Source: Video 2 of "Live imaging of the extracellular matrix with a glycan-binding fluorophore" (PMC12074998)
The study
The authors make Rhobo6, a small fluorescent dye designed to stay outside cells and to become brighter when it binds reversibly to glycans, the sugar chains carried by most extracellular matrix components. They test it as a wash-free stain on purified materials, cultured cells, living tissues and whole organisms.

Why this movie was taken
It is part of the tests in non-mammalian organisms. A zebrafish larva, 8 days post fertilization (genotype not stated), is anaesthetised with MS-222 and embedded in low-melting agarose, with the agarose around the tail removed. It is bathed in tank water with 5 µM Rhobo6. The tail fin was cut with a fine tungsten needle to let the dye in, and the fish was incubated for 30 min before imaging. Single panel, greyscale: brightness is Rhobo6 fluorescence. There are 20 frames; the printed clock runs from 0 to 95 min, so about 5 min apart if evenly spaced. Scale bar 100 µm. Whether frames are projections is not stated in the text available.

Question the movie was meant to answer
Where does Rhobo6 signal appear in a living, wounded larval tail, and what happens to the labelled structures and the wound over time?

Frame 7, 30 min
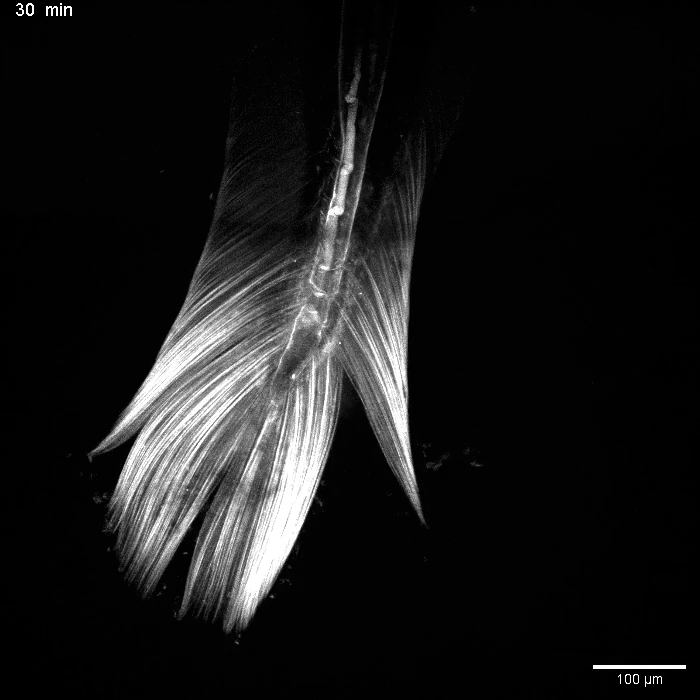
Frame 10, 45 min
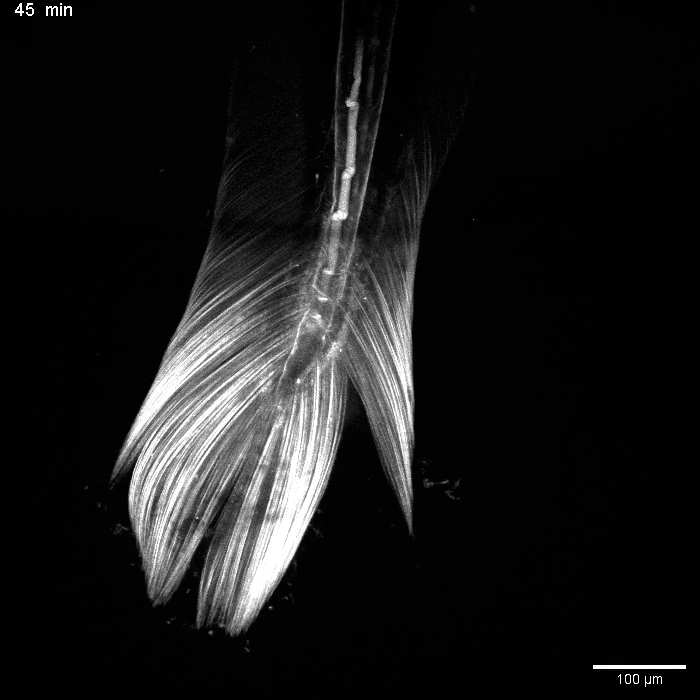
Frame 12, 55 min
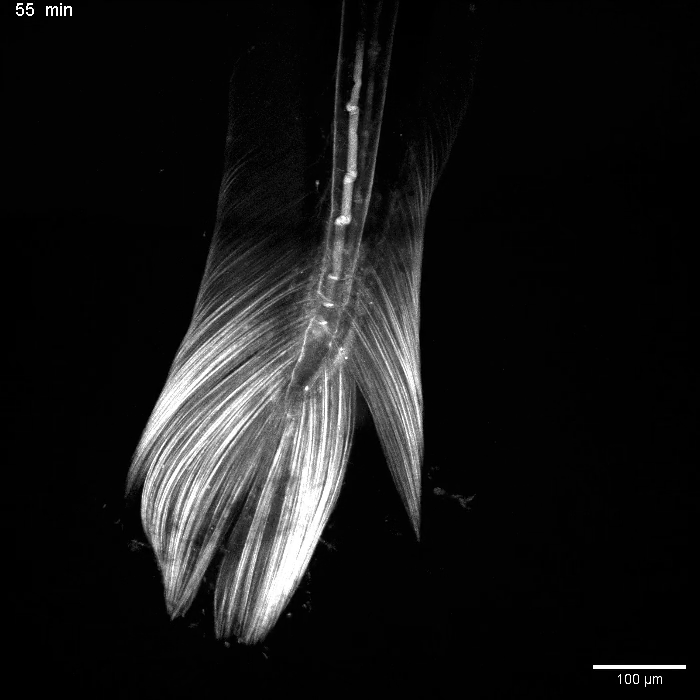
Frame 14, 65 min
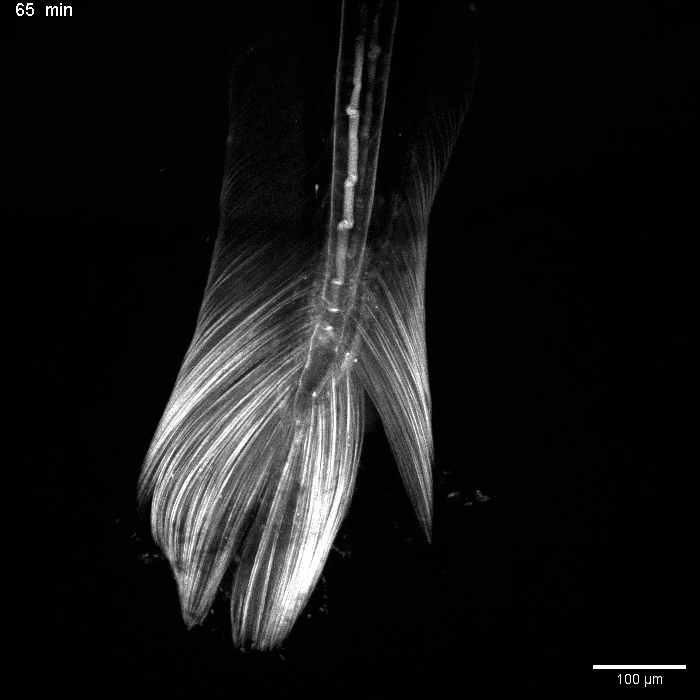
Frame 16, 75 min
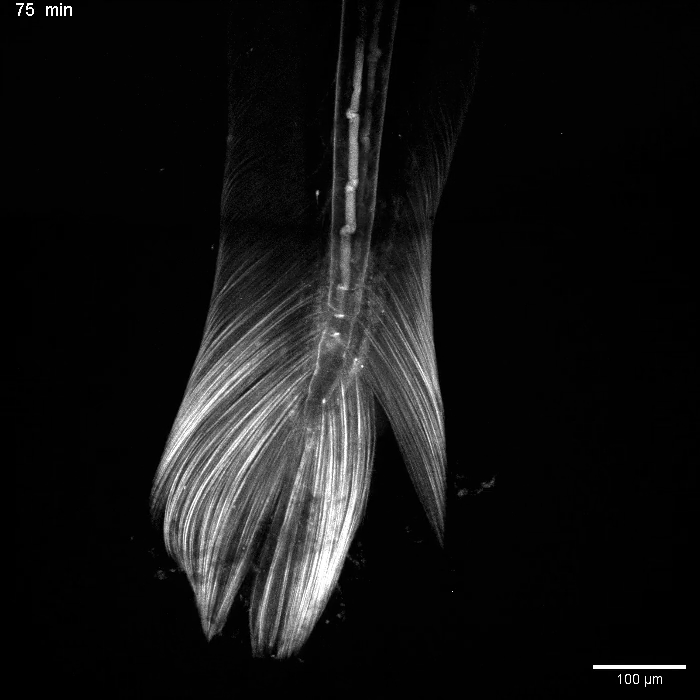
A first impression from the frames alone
Rods appear cinched at a waist level with the stalled dim band. Seen: the ragged inner end gathers to a point by 45 min, with most of the narrowing within about ten minutes. From about 50 min its margin has a distinct shoulder, beyond which rods converge like brush bristles. Faint transverse lines cross the lobe near this level, roughly where the band stalled. Rods trunkward of it bow outward. Inference: a circumferential epidermal edge or contractile collar may squeeze the bundle, leaving bare rod ends beyond it. That would make bowed actinotrichia an in vivo force gauge. Rolling of the lobe into a tube would give a similar outline.

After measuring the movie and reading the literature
Cut fin flap narrows and bends its rods
In one wounded zebrafish larva, a flap of the cut tail fin gathers to a point and the rods along one of its two edges bend inward below a fixed shoulder; the opposite edge stays straight, which speaks against a squeezing collar and fits a wound edge drawing in.

First, what went against the idea. A squeezing collar should leave a waist and bend the rods on both sides of the flap. The flap has no waist and its rods do not splay beyond the shoulder, and the rods along its cleft side stay straight. Whether skin, actin or a fold lies at the shoulder cannot be tested here: one label, no depth, no perturbation.

The shape change itself is real. The movie shows one larval zebrafish tail fin nicked in three places, its long collagen rods, taken to be actinotrichia, lit by Rhobo6. Both main flaps narrow. The left one, 45 px above its tip, goes from 88 to 54 µm by 45 min and 47 µm at the end. Along its outer margin the rods begin nearly straight, start to bow at 35-40 min, and by 95 min bend inward by 16-41° and recover by 17-22° nearer the tip, in 9 of 9 analysis settings; the first frame shows 11-14° and almost no recovery. A shoulder and a dim zone share a level about 95 µm from the tip in the last 8 frames.

This lasting bend occurs on 1 of 4 lobe margins. The right flap's outer rods show a brief version at 20-35 min, in a partly saturated region, and no recovery at the end. Most of the narrowing came before the shoulder, and the pointed outline is partly old: the cut end was oblique from the start and short outer rods still end at the shoulder.

The simplest account is that the whole wound edge draws in. The cleft shortens from 165 to about 85 µm, and the outer flap closes onto this one just as bowing starts, on the side that bends. Lacerated and amputated larval fins are known to contract by a purse string or an actomyosin border, but in 10-20 min; this movie starts after a 30 min incubation, so the link is inference. Curling of the lobe's edge also fits a one-sided bend. Integrated brightness shows no jump at the brighter cone, which favours packing over a doubled layer without excluding a curl. Contact with the outer flap is a smaller possibility.

The paper prints the 90 min frame, where the pointed flap is visible, but says only that wound healing was imaged. What is left as new is a slow, one-sided rod bend in one lobe of one fish. The force-gauge claim is not supported. Depth stacks and a skin or actin reporter would separate closure from curling.

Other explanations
Rolling or folding of the lobe (about 22%). For: outline, converging rods, brighter cone; one-sided bending suits a curled edge. Against: no clear crossing second layer in zooms; strip-integrated brightness falls smoothly at the brightness step, favouring packing over doubling. The deciding test, a z-stack, cannot be run on a flat movie.

Circumferential collar or advancing skin edge (about 10%). Tests it needs: a waist (came out against); bending on both sides (came out against, cleft side straight); a visible ring or skin edge (cannot be run, no label). For: fixed shoulder and dim zone at one level, re-straightening beyond, brightness step. Also against: the dim zone and brightness step are about 30 px apart. The right lobe is mixed: its outer rods show a short-lived bend and recovery at f5-f8 (108° to 121° to 109° at f7) in a bright, partly saturated region, then by f20 turn inward from 102° to 121° with no recovery; its cleft-side rods turn 103° to about 93° with no recovery.

Passive mechanics: tail swing, contact with the outer flap, leftover agarose (about 8%). For: flap contact coincides with the start of bowing, on the side that bends. Against: narrowing continues while the swing reverses.

Display artefact: unlikely; the bend survives 9 of 9 settings, develops progressively, and no repeated or spliced frame was apparent.

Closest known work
PMC9828577 (opened, passages), nearest: amputated larval fin narrows across the cut within 10 min by an actomyosin cable, measured as fin width. Same: a cut larval fin narrows. Differs: faster; no rod shape in the passages read.
PMC7721437 (opened, passages): needle laceration dorsal and ventral to the notochord tip; tissue contracts around the wound over 15-20 min; purse string in the superficial layer. Same: nearly the same injury. Differs: labelled cells, earlier times; no passage read dealt with actinotrichia.
Left as new: only the slow one-sided bend of live rods below a fixed shoulder, in one lobe.
PMC11361710 (opened, passages): epithelial contraction at the edge after transection; fast keratinocyte movement after burn. No rod bending in passages read.
PMC5790375 (opened, passages) and PMC6602581 (opened, passages): fin-wound collagen forms projections or changes angle over hours to days; burnt fin tissue curls up, a precedent for the rolling rival.
PMC7591588 (opened, beginning): mesenchymal cells bundle and align actinotrichia, not at wounds.
PMC11409509 (opened, passages): live actinotrichia dynamics over days; no wound-edge bending in passages read.

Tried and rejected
Waist search by perpendicular and horizontal widths: none. Two-sided bend test: cleft side straight. Repeat in the right lobe: narrowing yes, lasting bend with recovery no, transient at f5-f8. Edge orientation in a check was noisy and replaced by readings inside the margin. Automatic shoulder finding by chord deviation locked onto the outer flap in f8 and f11-f18 and was discarded there. Peak counts across the cone (11 to 3) not used as rod counts: packing and resolution confound them. Layer-doubling test by strip-integrated brightness: no jump, though early frames saturate and the test has no positive control. Other movie: no fin.

